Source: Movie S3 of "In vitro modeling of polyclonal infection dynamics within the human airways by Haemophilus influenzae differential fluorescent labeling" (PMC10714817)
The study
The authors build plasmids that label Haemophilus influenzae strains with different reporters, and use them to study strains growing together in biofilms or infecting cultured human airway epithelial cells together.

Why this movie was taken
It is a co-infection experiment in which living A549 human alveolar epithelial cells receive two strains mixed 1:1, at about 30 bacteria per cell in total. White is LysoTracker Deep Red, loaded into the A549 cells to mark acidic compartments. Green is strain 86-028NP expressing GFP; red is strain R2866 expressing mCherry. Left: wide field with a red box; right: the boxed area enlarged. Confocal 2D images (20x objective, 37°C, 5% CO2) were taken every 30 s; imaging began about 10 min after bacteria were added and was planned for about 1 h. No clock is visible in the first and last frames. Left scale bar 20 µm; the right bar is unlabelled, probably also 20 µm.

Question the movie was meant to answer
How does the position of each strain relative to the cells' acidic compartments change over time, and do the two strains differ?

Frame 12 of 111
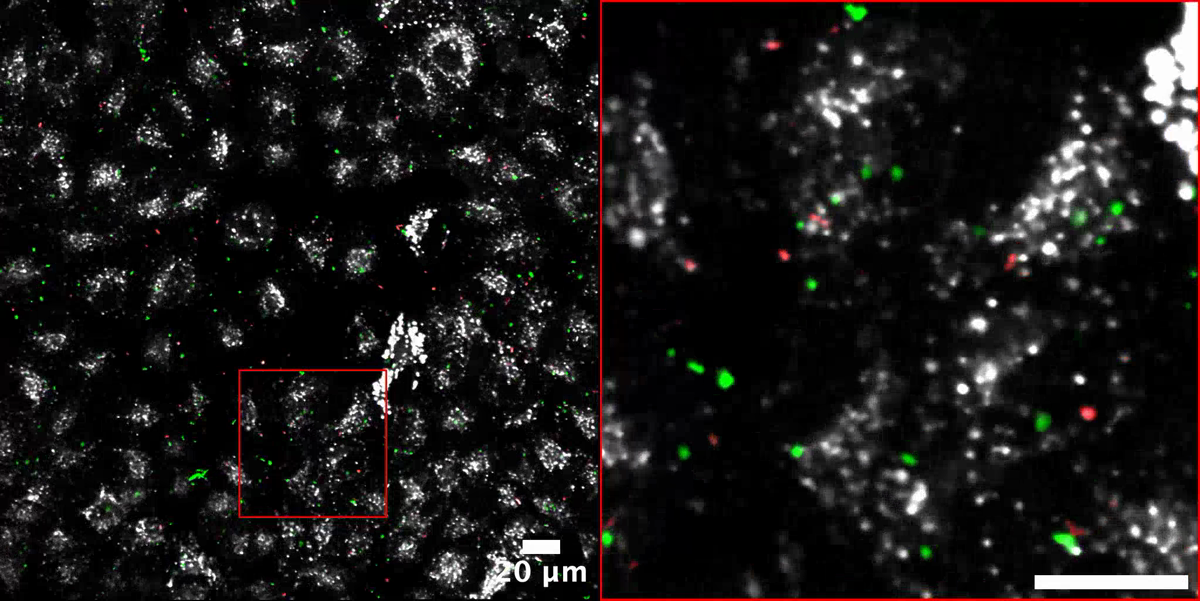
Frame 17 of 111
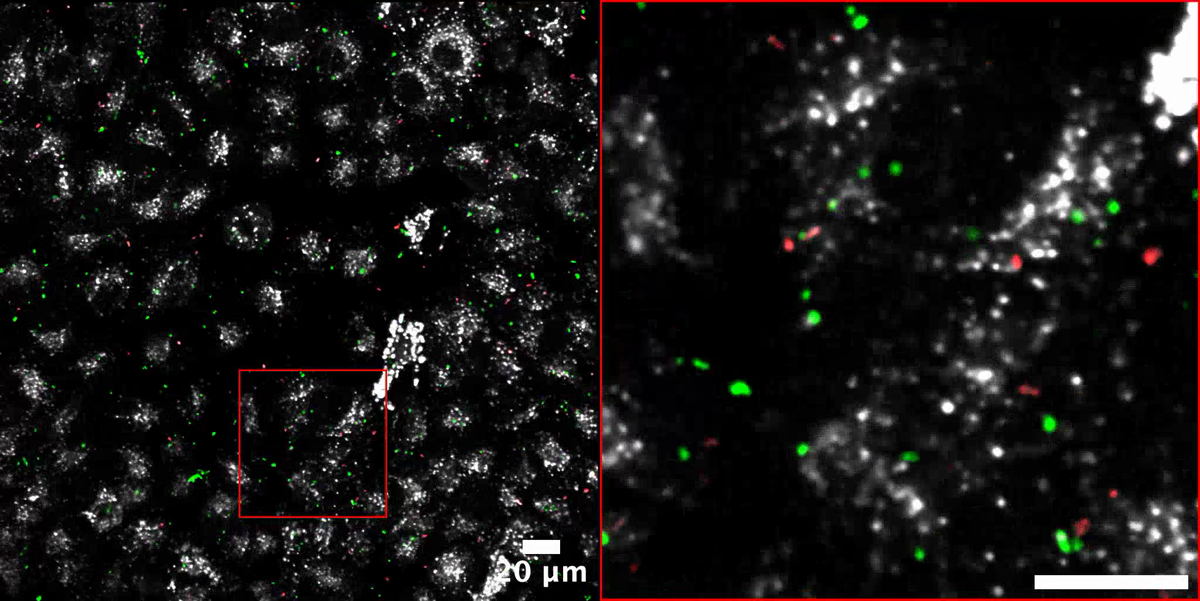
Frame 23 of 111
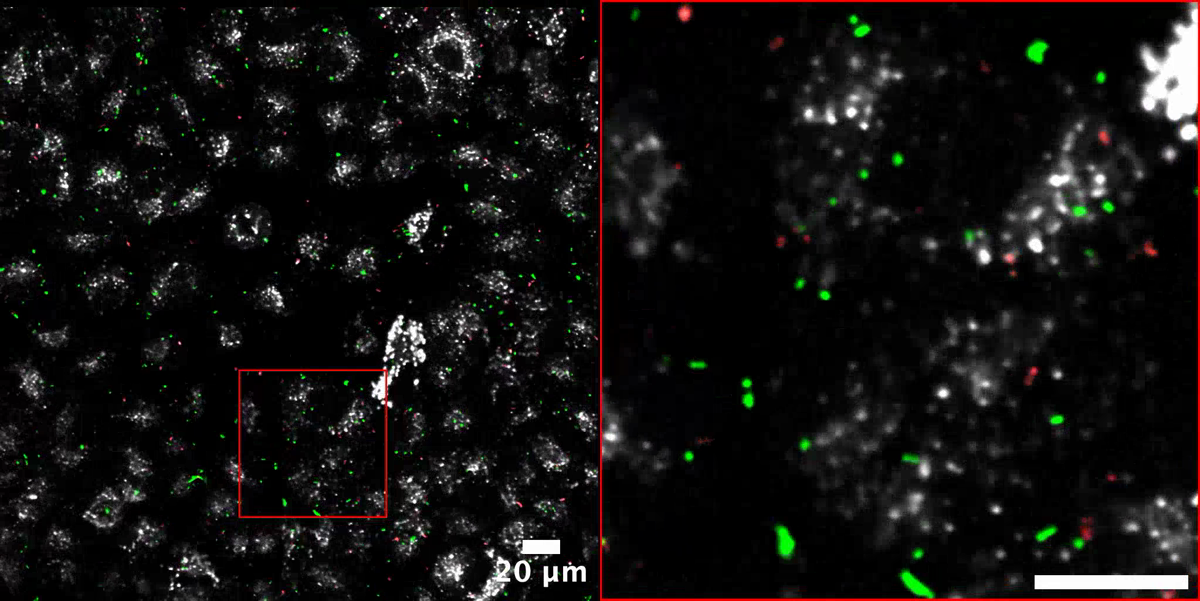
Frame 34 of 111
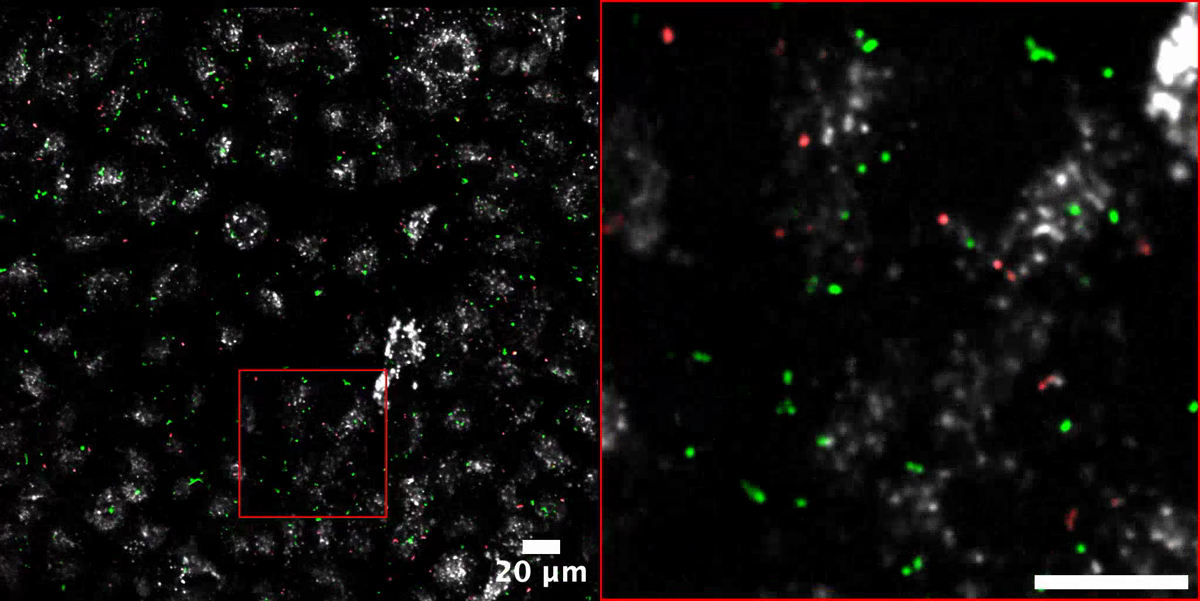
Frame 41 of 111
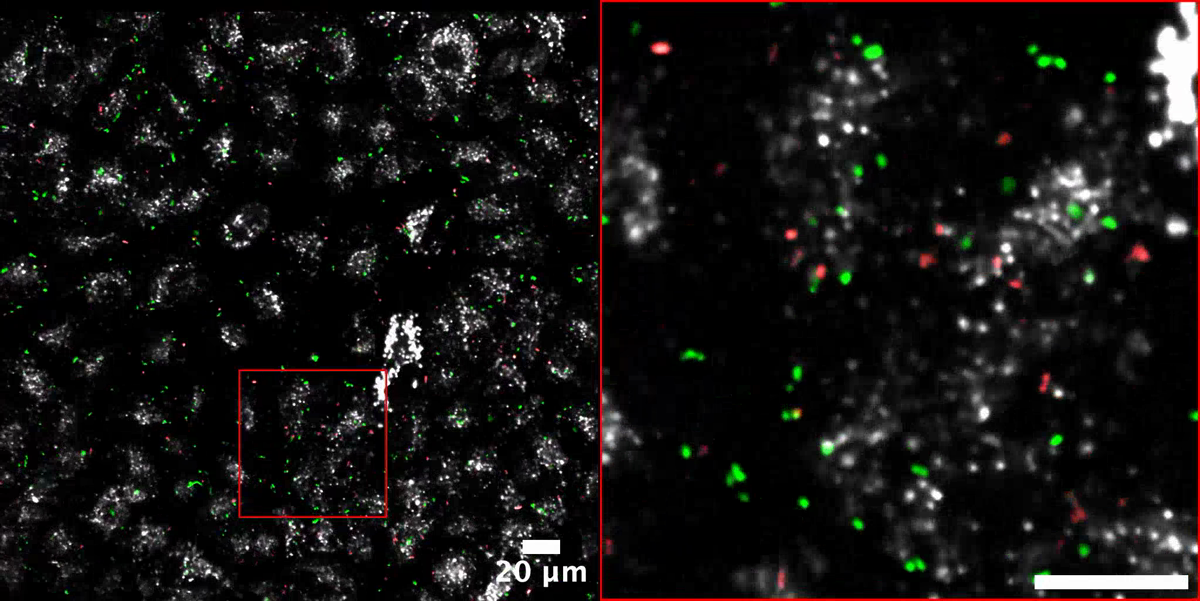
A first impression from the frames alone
Slow focus cycling acts as an accidental depth probe and suggests the 'longest-associated' bacterium lies at a different height from the acidic organelles. In the sampled frames, the 86-028NP cell over the cluster is blurred or dim when LysoTracker puncta are sharp (about 12-13, 45-48, 80-85, 107-111). It is compact and bright when the puncta are dim (about 19-35, 57-67). The 86-028NP and R2866 bodies in the gap follow much the same pattern: hazy around 41-48 and 76-85, clearer around 63-70 and 95-107. The earlier notes treated the dimming only as a nuisance. If it is focus drift, bacteria that sharpen out of phase with organelles sit at another depth, probably on the cell surface, and any that sharpen in phase are better entry candidates. This weakens the best candidate for an acidic vacuole, though the match is not perfect in every frame.

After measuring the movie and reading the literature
Focus drift hints bacteria sit off organelle height
As the microscope's focus slowly rocked, 9 of 11 tracked green bacterial bodies around one cell, including the one that seemed to sit among its acidic organelles, dimmed when the organelles sharpened, which suggests a different height; a blur test that should have confirmed it did not, and the movie cannot show whether any of them was inside the cell.

What failed comes first. If focus drift alone were at work, bacteria that brighten with the organelles should narrow as they do so. All 18 of 18 green ones widened. Sorting by place was not significant in any of the three other movies. No strongly antiphase red body was found among 10. The movie has no z-stack or inside/outside stain, so nothing here shows whether a bacterium is inside.

What is seen: the acidic organelles fade and sharpen about every 17 minutes. The green 86-028NP body on one organelle cluster tends to do the reverse. In frames 12-53, using only pixels not whitened by organelles, r=-0.81, but that is hardly more than one cycle (p=0.057); overall r=-0.51, p=0.02. The claimed brightness at frames 57-67 is absent, where a bright vesicle beside it clips the display.

Around that cell, 9 of 11 green track pieces are strongly antiphase, against 3 of 32 elsewhere in the enlarged view, where 17 of 32 are strongly in phase. I drew the box after seeing the map, and two pieces probably belong to one bacterium. Bodies in the dark gap cannot be explained by clipping. Opposite responses in the same channel argue against a lamp or dye change. In the wide field, 40 of 191 are strongly antiphase and 55 in phase, against 30 each by chance (joint p=0.018); antiphase bodies favour organelle-rich places (p=0.044).

A height difference with slow focus drift remains the best account of the first cycle, at about 65%. That these bacteria are on top of the cell is a weaker inference, about 45%: the gap looks like a nucleus, but I could not fix the direction of focus. The rule that in-phase bodies are better entry candidates is not supported; they favour organelle-poor places.

The rhythm itself appears in all four movies, three of them in step, which points to the instrument. My rough overlap measure falls as organelles sharpen for 86-028NP in 3 of 3 movies and for R2866 in 1 of 3, partly because its denominator is organelle area. The paper reports neither focus nor height; Fig. 5A humps near 25 minutes match by eye only. Fig. S4 shows 86-028NP does enter cells in a longer assay. Nearest work opened: other NTHi strains were over 99% adherent.

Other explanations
1. Display clipping of green over white: real, and core green follows local white (r=-0.66 over all usable frames). It cannot explain gap bodies on black. As sole cause for the on-cluster body: 15%.
2. Chance match of slow curves: three cycles; single-track p mostly 0.03-0.09; the cell's box was chosen afterwards. 15%. Against: joint excess p=0.018 and place p=0.044 in S3; for: no significant place effect in 3 other movies.
3. Movement, tumbling or entry: after frame 54 an acidic vesicle lies about 6-7 px (0.8-1 um) away through frame 69 and green is lower at like focus; acid-dimmed GFP is possible. But green partly recovers at 96-105 and separation varies 6-20 px. 10%; could act together with focus.
4. Dye, laser or gain change alone: contradicted by opposite responses in the same channel. 3%. It could still contribute to the organelle cycle.
5. Track swaps: affect frames 66-80, not 12-53.

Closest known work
PMC10167379 (opened, passages): nearest. Other NTHi strains on airway epithelium; adherent bacteria >99% of those interacting with cells at 4 h, by plating. Same point that most cell-associated bacteria need not be inside; different strains, cells, time and method.
PMC10714817 (opened, source): same movies; overlap read as intracellular, no focus or height argument.
Seen only as search openings: PMC5943362 (focus drift in live imaging, yeast), PMC11355451 (lateral drift), PMC4849778 and PMC4647820 (NTHi invasion).
Left as new: only that this movie's focus cycling gives a rough hint of height for bodies round one cell, and that the overlap measure moves with it. Searches were limited.

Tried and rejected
FWHM as focus test: came out against, 18 of 18 in-phase tracks widen. Peak-normalised gradient: falls with F in most bodies, no sorting. Enlarged-view place test: rho -0.46, p=0.058, 41 tracks. Red place test in S3: p=0.125 on 42 tracks and 0.056 on 31, with 0 of 10 enlarged-view tracks strongly antiphase. S4 place effect: naive p=0.008 is withdrawn; with the phase null and clipped tracks removed p=0.17. Direction of focus from tall cells: indecisive. Close vesicle co-travel: not established. A check returned no output; its tests were rerun as checks.

